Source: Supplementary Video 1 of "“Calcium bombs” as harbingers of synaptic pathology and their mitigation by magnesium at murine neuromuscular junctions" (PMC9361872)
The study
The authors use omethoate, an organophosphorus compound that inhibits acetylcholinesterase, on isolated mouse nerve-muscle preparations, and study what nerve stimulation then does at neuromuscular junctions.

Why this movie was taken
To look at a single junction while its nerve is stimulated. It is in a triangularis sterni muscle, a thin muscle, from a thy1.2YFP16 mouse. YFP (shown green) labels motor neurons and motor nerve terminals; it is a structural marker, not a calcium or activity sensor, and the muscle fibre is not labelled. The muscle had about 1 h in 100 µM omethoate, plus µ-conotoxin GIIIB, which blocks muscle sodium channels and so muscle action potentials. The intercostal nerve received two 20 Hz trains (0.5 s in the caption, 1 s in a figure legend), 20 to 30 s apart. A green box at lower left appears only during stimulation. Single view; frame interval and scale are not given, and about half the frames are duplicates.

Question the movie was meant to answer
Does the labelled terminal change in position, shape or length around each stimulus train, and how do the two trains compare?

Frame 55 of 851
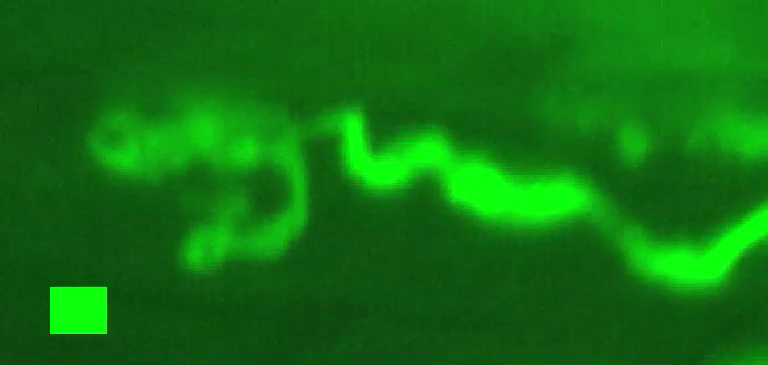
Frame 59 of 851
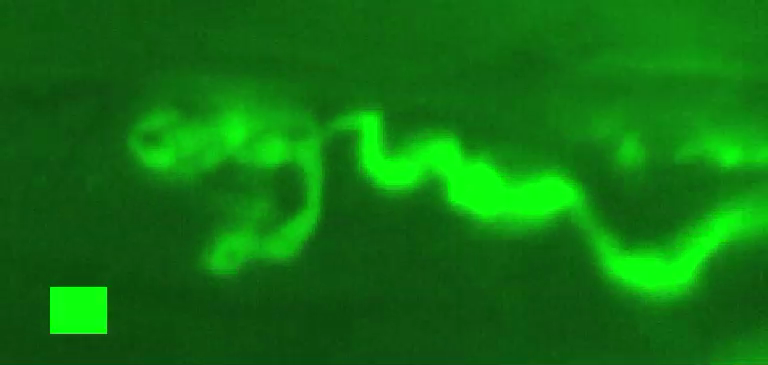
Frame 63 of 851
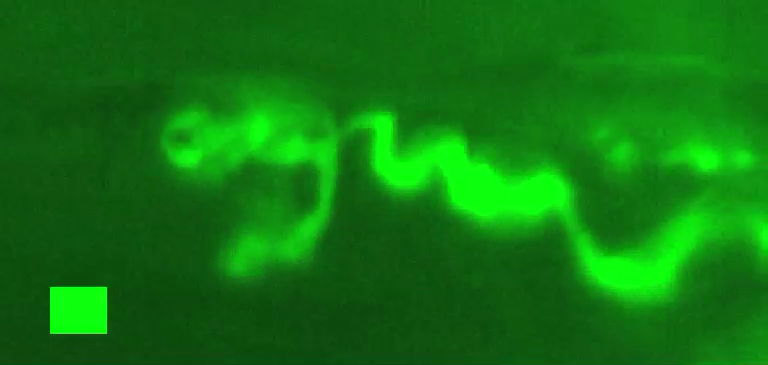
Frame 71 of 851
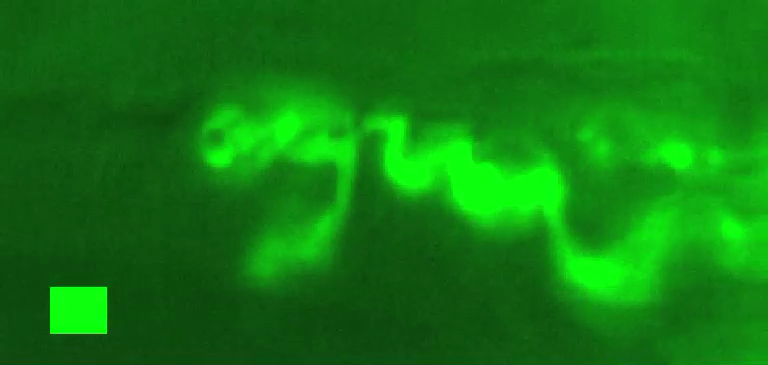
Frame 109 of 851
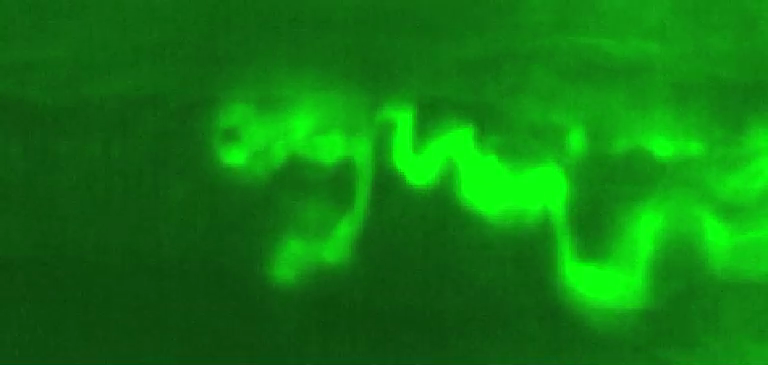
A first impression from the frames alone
The terminal widens across the fibre as it shortens along it, and the widening outlasts recovery along the axon. Not in the notes. Seen, by eye: the gap between cluster tip and arm tip, measured across the axis, grows by roughly 30% from frame 49 to frame 109. It is still clearly wide at frame 289, when the axon's course has mostly recovered, and returns near rest only by about frames 505-583, with the cluster's length. The hole at the cluster tip also turns from a slit into a round opening and later elongates again. Established: a muscle fibre keeps nearly constant volume, so shortening by about a third should widen it by about a fifth to a quarter, roughly the change seen. Inference: the fibre stays locally thickened under the endplate. A simple pull by neighbouring fibres need not produce this, so it is the movie's best evidence for contraction persisting there. Rolling of the fibre or tilt of the terminal could mimic it.

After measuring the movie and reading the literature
Poisoned nerve ending widens as its muscle shortens
In one poisoned mouse nerve-muscle junction, the nerve ending was squeezed to about two thirds of its length and spread about a quarter wider after the first nerve stimulation, roughly as expected if it rides on a muscle fibre of constant volume, and it recovered several seconds later than the neighbouring stretch of nerve fibre.

One junction, one usable train, and no direct view of the fibre: those limits come first. Within them, the first reader saw correctly. The terminal widens across the fibre while it is compressed along it, in 1 of 2 trains clearly.

I tracked landmarks and fitted a two-dimensional strain to the terminal. By the end of the first train it is 0.65 of resting length and 1.26 of resting width; the tip-to-tip gap grows by 30% and is still 20% larger at frame 289. Blur and pure shortening imposed on a resting frame gave no false widening. The branch cluster and the lower arm each widen when fitted alone (1.30 and 1.23), so this is not only one branch sliding from the other. The cluster-tip hole rounds and elongates again, noisily.

The best explanation is ordinary mechanics: a fibre of constant volume widens as the inverse square root of its length. The whole terminal's slope is -0.47 on shortening and -0.51 on relaxation. Against an exact match, the cluster widens more and the arm less than predicted, and width first exceeds and later falls below prediction. In the second train widening is small and the sub-regions disagree. The arm goes out of focus, so fibre roll is not excluded. Fibre girth was not seen; background edges were unusable.

Timing is more informative. The adjoining axon half-recovers by frame 249, terminal width by 391 and terminal length by 491 (5.0, 7.8, 9.8 s). While the axon begins to re-extend, frames 145-209, the terminal holds near 0.65. That favours, without proving, contraction persisting under the endplate. The first reader overstates the widening: length persists longer, the axon course widens too (1.19), and passive compression would also widen a fibre. Hence partly supported.

The paper reports the prolonged local contracture and plots it along the axis only (Fig. 2C-E; text); its lowest-bouton trace already declines slowly to 12 s. I found no width there. Its inter-fiducial length spans terminal and axon: near recovery at 8 s, when the terminal alone is 0.76 of rest. Girth gain on shortening is stated in PMC4195266; aftercontractions under other inhibitors are in PMC9826304. No terminal-width measurement turned up in the searches, but the older contracture papers could not be read. The other movies cannot test it. A modest new case of a known kind.

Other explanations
1. Fibre roll. FOR: arm and cluster defocus differently, in opposite senses in the two trains; sub-regions deviate oppositely in train 1 and disagree in train 2. AGAINST: cluster and arm each widen in train 1 (1.30, 1.23). Not excluded without depth data. About 12% as the main cause; likely a contributor to the residuals and to train 2.
2. Passive compression by neighbouring contracting fibres, with slow passive recovery. FOR: the whole field shortens and the axon course shortens and widens about as much (0.67/1.19). AGAINST: the axon course is 80% recovered by f311, the terminal length only by f599. The widening cannot separate this from active contraction; only the timing argues. About 8%.
3. Tilt. FOR: focus changes. AGAINST: shortening to 0.65 by tilt alone needs about 49 degrees and does not widen the other axis. About 3%.
4. Blur making edges look wider. AGAINST: controls with sigma 4-8 blur return 1.00. About 1%.
5. Registration or compression artefact. The paper used StackReg/TurboReg, mode for this movie not stated; axon and terminal recovering differently is not what one global affine warp gives. About 1%.

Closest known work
PMC9361872 (source, opened): same junction; longitudinal contracture and aftercontraction shown. Left as new: the across-axis strain, and terminal and axon recovery separated.
PMC4195266 (opened), nearest for the widening: states that muscle fibres are nearly incompressible and gain girth as they shorten (expected Poisson ratio 0.43 at strain 0.2); measured by ultrasound in human fascicles, smaller than expected. Same principle; different scale, no endplate.
PMC9826304 (opened): donepezil and neostigmine give aftercontractions, and donepezil endplate Ca2+ rises, in mouse FDB; x,y,z displacement of the endplate noted; no width in the passages read.
PMC5999145 (not opened, abstract): near-constant-volume muscle links shortening to radial displacement.
PMC2175761, Hong & Chang 1993 (not in the open collection): local contracture of the endplate region with anticholinesterase; whether width was measured is unknown. Leonard & Salpeter 1979, Burd & Ferry 1987 and Ferry & Cullen 1991, cited by the source for localized contractures, were not read.

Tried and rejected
Fibre width from faint background lines: unusable, compression blocks and glare. Landmark tracking through train 2: lost at f629-633. Refit of train 2 from its own rest frame and backwards from f851: 0.84/1.06 at f627, about 0.97/1.02 by f633 across the image jump; sub-region widths disagree. FDB fibre width in Videos 3-7: looked at, not measured, because brightness moves the apparent edge. Exact constant-volume match: rejected, whole-terminal residuals reach 6% and the parts deviate oppositely. Widening as specific to the terminal: rejected, the axon course also widens (1.19).

